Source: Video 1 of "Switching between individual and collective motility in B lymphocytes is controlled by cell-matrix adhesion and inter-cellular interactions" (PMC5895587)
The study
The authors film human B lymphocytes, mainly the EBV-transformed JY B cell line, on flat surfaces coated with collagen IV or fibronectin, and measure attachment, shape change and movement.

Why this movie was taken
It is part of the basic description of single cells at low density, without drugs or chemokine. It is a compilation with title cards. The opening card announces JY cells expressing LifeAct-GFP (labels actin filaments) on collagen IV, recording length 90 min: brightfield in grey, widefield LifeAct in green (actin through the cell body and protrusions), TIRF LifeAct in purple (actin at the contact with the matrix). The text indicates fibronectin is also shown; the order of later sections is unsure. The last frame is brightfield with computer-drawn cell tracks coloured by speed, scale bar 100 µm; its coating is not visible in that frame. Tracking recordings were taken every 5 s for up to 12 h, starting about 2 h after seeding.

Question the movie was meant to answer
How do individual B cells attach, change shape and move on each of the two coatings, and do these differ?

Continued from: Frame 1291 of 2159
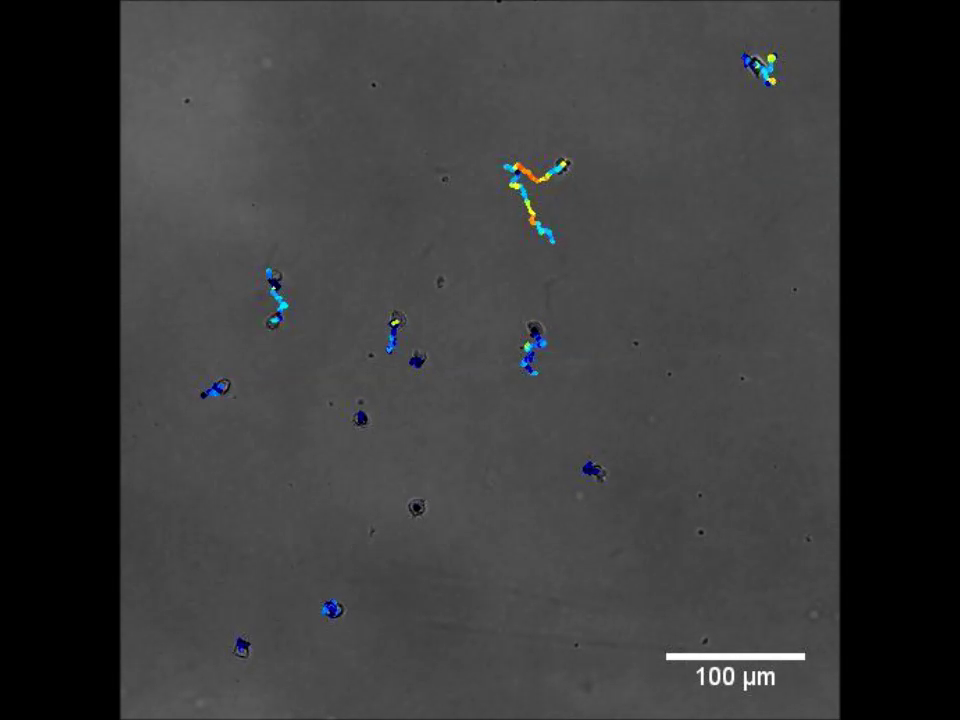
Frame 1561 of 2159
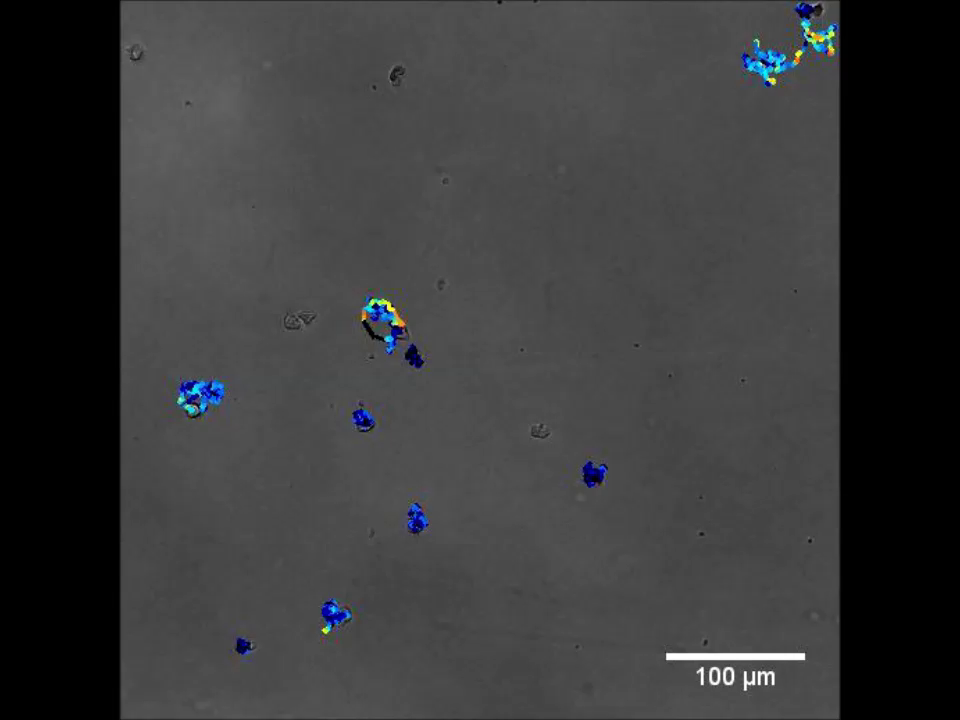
Motility on collagen IV proves changeable within single JY cells: they switch between pausing and running rather than staying "fast" or "slow". The fastest cell loops back to its earlier turning site, runs away, pauses, circles and runs again. It adds roughly 500 µm of path, averaging about 12 µm/min, but ends only about 130 µm from its start, which fits polarity that is repeatedly lost and rebuilt without an external cue.

The upper-right cell leaves its knot in one quick burst, then makes a second knot at the field edge. The central cell also breaks from slow wandering into a fast loop, although the long dark stretch closing it may be a tracking gap. Most lower cells still reshape in place.

The left pair separates by about 45 µm, then touches again, so their contact is reversible. Its earlier back-and-forth speed peaks may be the tracker swapping between the two cells, so my reading of one leaving while its neighbour stayed is unsafe. Vanished tracks do not mean detachment: untracked cells remain nearby, probably including the fast one.

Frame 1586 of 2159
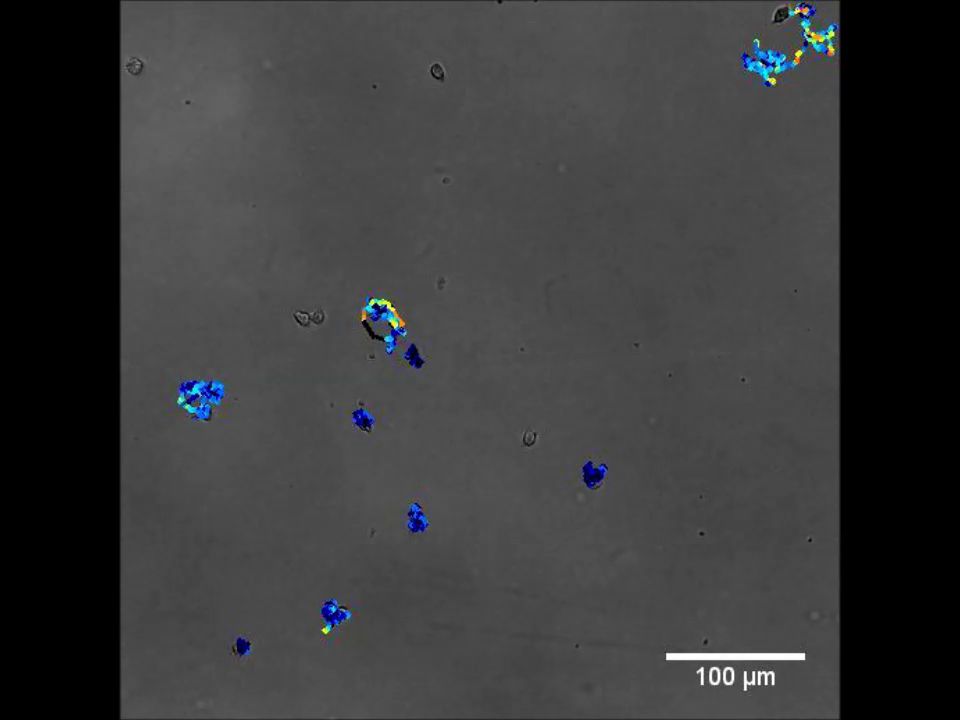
JY cells on collagen IV again leave a pause by abrupt repolarisation. The upper-right cell lingers in its second knot for most of this interval, then shifts about 18 µm back into the field, drawing a high-speed track segment. Such a switch probably reflects one protrusion becoming dominant while actomyosin contraction frees the rear, although brightfield shows neither actin nor grip.

A strongly bent, untracked cell near the top moves about 30 µm in a more sustained way and ends as a compact oval, so crawling does not require one fixed shape. It may be the earlier fast runner, but its identity is not secure.

The untracked pair beside the central tracks stays in contact while both cells turn from angular to rounder forms, with little net travel. The lower tracked cells also remain local, so the population's mixed behaviour persists; without TIRF, anchorage and weak polarity remain equally plausible reasons for staying put.

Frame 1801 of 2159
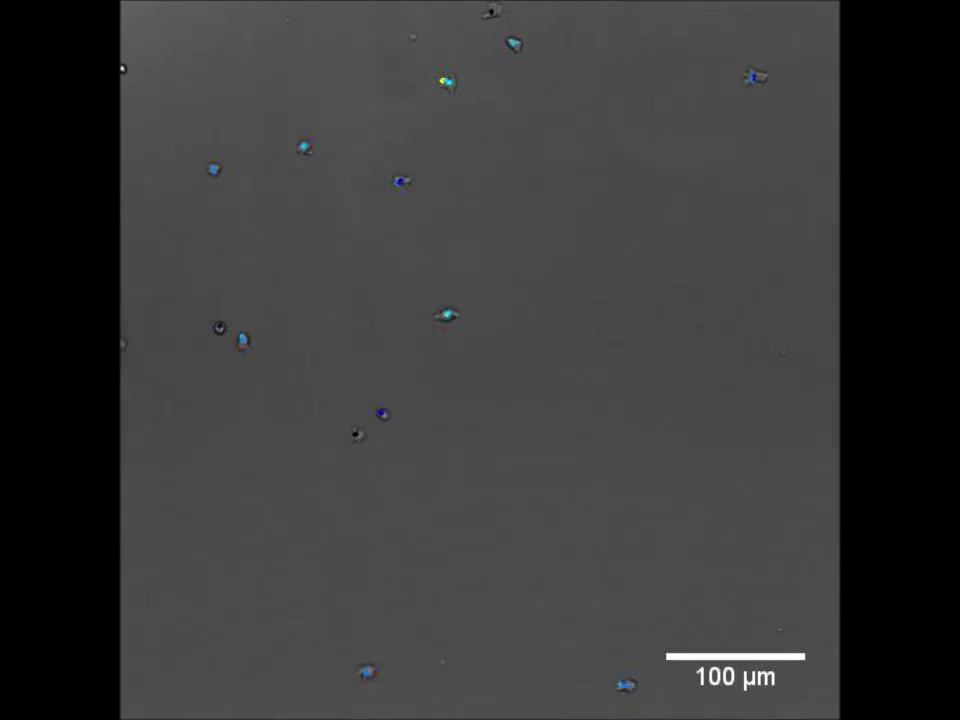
On fibronectin, JY cells are already polarised and shifting as this new 60 min tracking recording opens, so the coating supports asymmetric shape without chemokine here too. A central cell is drawn into a spindle with tapered ends, and several others carry a ragged fringe or projection on one side. These are probably actin-driven fronts or trailing tails, but brightfield cannot say which, or whether they grip. A few cells remain compact and round, including one beside an oval neighbour.

The first track segments already differ between cells: one upper cell reaches roughly 10–15 µm/min, several are near 5–8, and others are close to zero. These values cannot yet be read as crawling. If positions were taken every 5 s, a 1 µm shift of the cell's centre during reshaping would score 12 µm/min. Whether fibronectin gives longer runs or the tight knots common on collagen IV is still open. This is a different field, so no collagen IV cell can be followed into it.

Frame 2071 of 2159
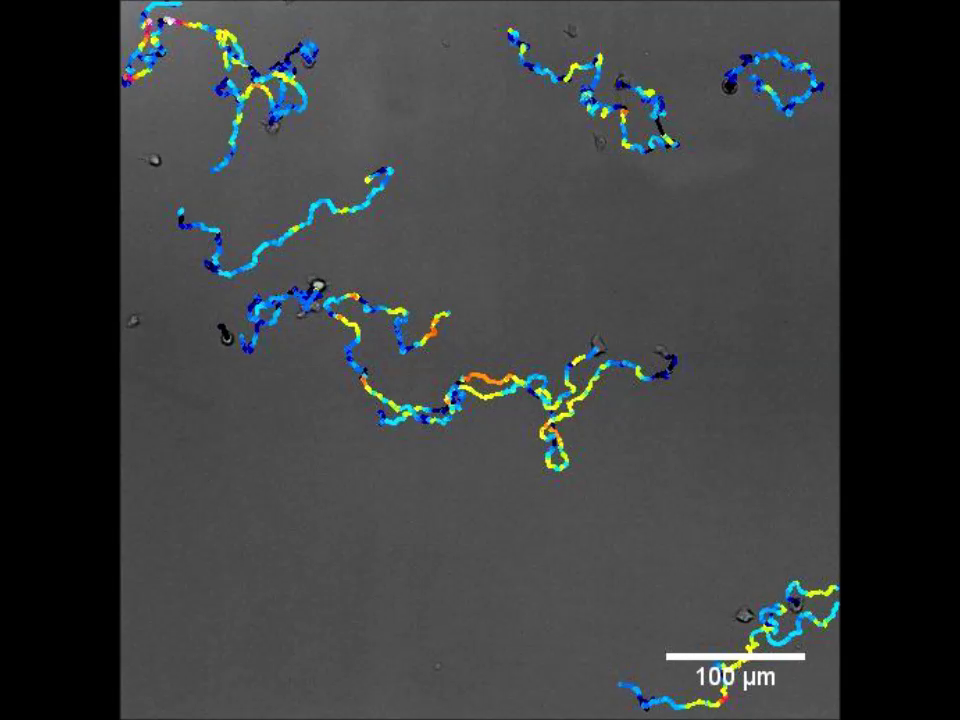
On fibronectin, most tracked JY cells now turn their shape changes into real travel, whereas on collagen IV many stayed in tight knots. The cell that opened compact and almost still makes the longest excursion: it runs, loops back and ends about 210 µm from its start, so a round cell is not necessarily inert. Another sustains a mostly 5–8 µm/min crawl for about 150 µm, then slows and turns. A dark, compact cell barely shifts throughout, which rules out drift. Steady front polarity with prompt integrin release at the rear would produce such runs, and it fits the front-patched crawlers seen by TIRF, though grip is not imaged here.

The central spindle cell meets a neighbour, then follows much of the longest crawler's route about 25 min later, closing to about 50 µm; chance or a matrix trail could explain this. The upper-right cell circles back and stalls, rounded.

Running and pausing persist, so the coatings may differ in run length, but this is one field each, and tracks of lost cells disappear.

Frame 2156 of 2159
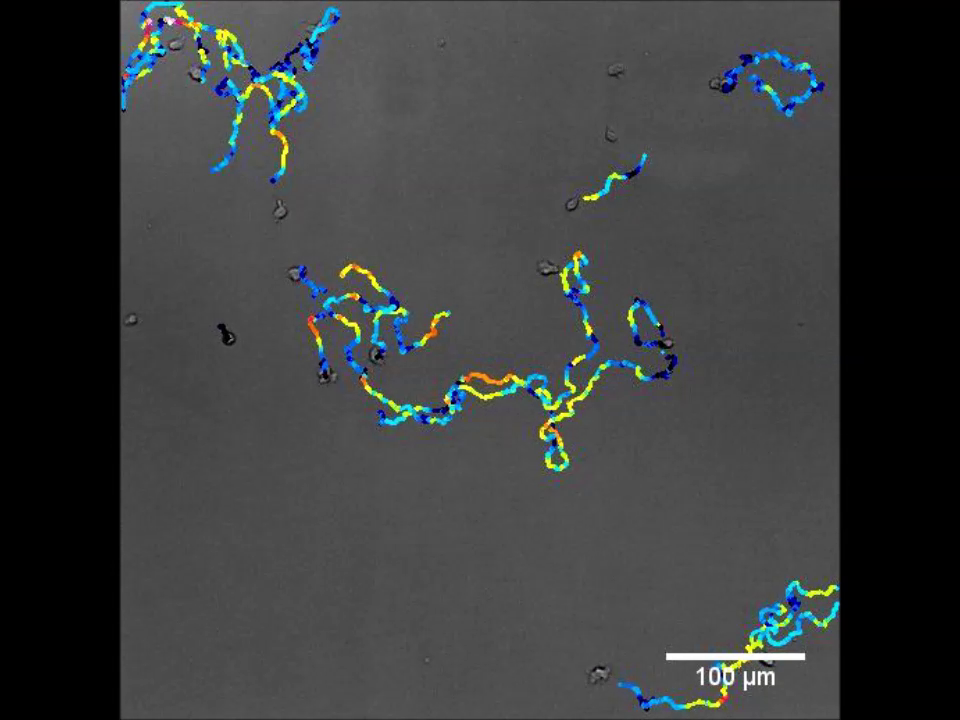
On fibronectin, JY cells keep switching between pausing and running right to the end of the record. The lingering upper-left cell suddenly leaves its tangle and moves about 60 µm away, its track reaching roughly 10–15 µm/min. An untracked lower-right cell, probably one cell throughout, crosses more than 100 µm in a fairly steady direction, so the tracks understate travel.

Direction is less durable. Of the two cells that shared a route, one runs about 65 µm and doubles back, while the other makes a nearly closed loop. Fronts are probably lost and rebuilt internally, without a lasting cue. The central cells that had been touching disperse, one track peaking near 20 µm/min, so contact restrains them only temporarily, although dropped tracks blur who went where. The dark compact cell still stays put, and the upper-right one barely shifts.

Both coatings thus support protrusion, local grip and bursty crawling. Longer runs on fibronectin remain a suggestion from one field each, needing population statistics.

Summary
JY cells probably move by pushing out actin at one end, gripping the matrix through integrins, and contracting and releasing the rear. This movie shows the actin, shape and movement; integrins and myosin were not imaged. In the first 90 min recording (collagen IV, about frames 212–510), many crawlers had little LifeAct at the matrix, while a few cells kept compact TIRF footprints and barely travelled, including one unusually large cell that kept extending and withdrawing its front. In the 90 min fibronectin recording (about frames 720–1020), footprints formed, shrank and vanished. Some sat at the front of moving cells, as in one crawler (about frames 820–850) and the two-cell chain by frame 1016; others anchored a cell while its partner pivoted. Groups formed and separated on fibronectin, and pairs rearranged on both coatings.

In 60 min tracking on collagen IV (to about frame 1590), seven of eleven displayed tracks spanned less than 50 µm near the end, while a few cells ran in bursts near 15–20 µm/min. On fibronectin (about frames 1801–2156), more cells made long, winding runs with pauses, loops and reversals, many tracks spanning 80 µm or more, while one compact cell stayed put.

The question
This movie answers the question partly. On both coatings, JY cells polarise, extend protrusions, make compact, changeable actin contacts and crawl in bursts without chemokine (frames 213–510 for collagen IV, 721–1016 for fibronectin). The clearest difference is travel: knots predominate on collagen IV (frame 1561), longer tracks on fibronectin (2071, 2156). Front-positioned TIRF patches accompanied travel more clearly on fibronectin (820–850, 1016), but they came and went, TIRF-dark crawlers occurred there too (853–873), and broader spreading did not appear.

Differences remain suggestive: there is one tracked field per coating, cells touch one another, and lost tracks disappear. Initial attachment is not seen, because tracking began about 2 h after seeding. LifeAct in TIRF is not a direct measure of adhesion strength, and a persistent fibronectin footprint dims through the recording, so bleaching may mimic slow loss of contact.

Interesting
First, cell–cell contact seems to set who moves. A gripping front cell advanced with a partner attached (frames 989–1016), and the partner was out of focus for part of the way, as if lifted and carried, while other cells pivoted around anchored partners. LFA-1 and ICAM-1, which maintain clumping in EBV-transformed B cells (PMC5705804), may transmit force between them. The coupling is clear; that the front cell pulls is likely but not measured. Blocking LFA-1, or traction-force imaging of pairs, would test this.

Second, bright cells on both coatings, most often on collagen IV, changed shape or travelled without a clear TIRF footprint. They may use weak or transient adhesion, or friction. I am moderately sure that actin close to the matrix is sparse, less so that adhesion is. Interference reflection microscopy with β1-integrin blocking would help.

Third, very large, LifeAct-bright cells appeared on both coatings: one gripping and reshaping on collagen IV (frames 213–400), and on fibronectin one round and probably displaced passively, another pear-shaped yet TIRF-dark (frame 1016). They may be polyploid or fused EBV-transformed cells, or affected by heavy LifeAct expression. I am unsure which. DNA staining, lineage imaging and unlabelled controls would separate these.

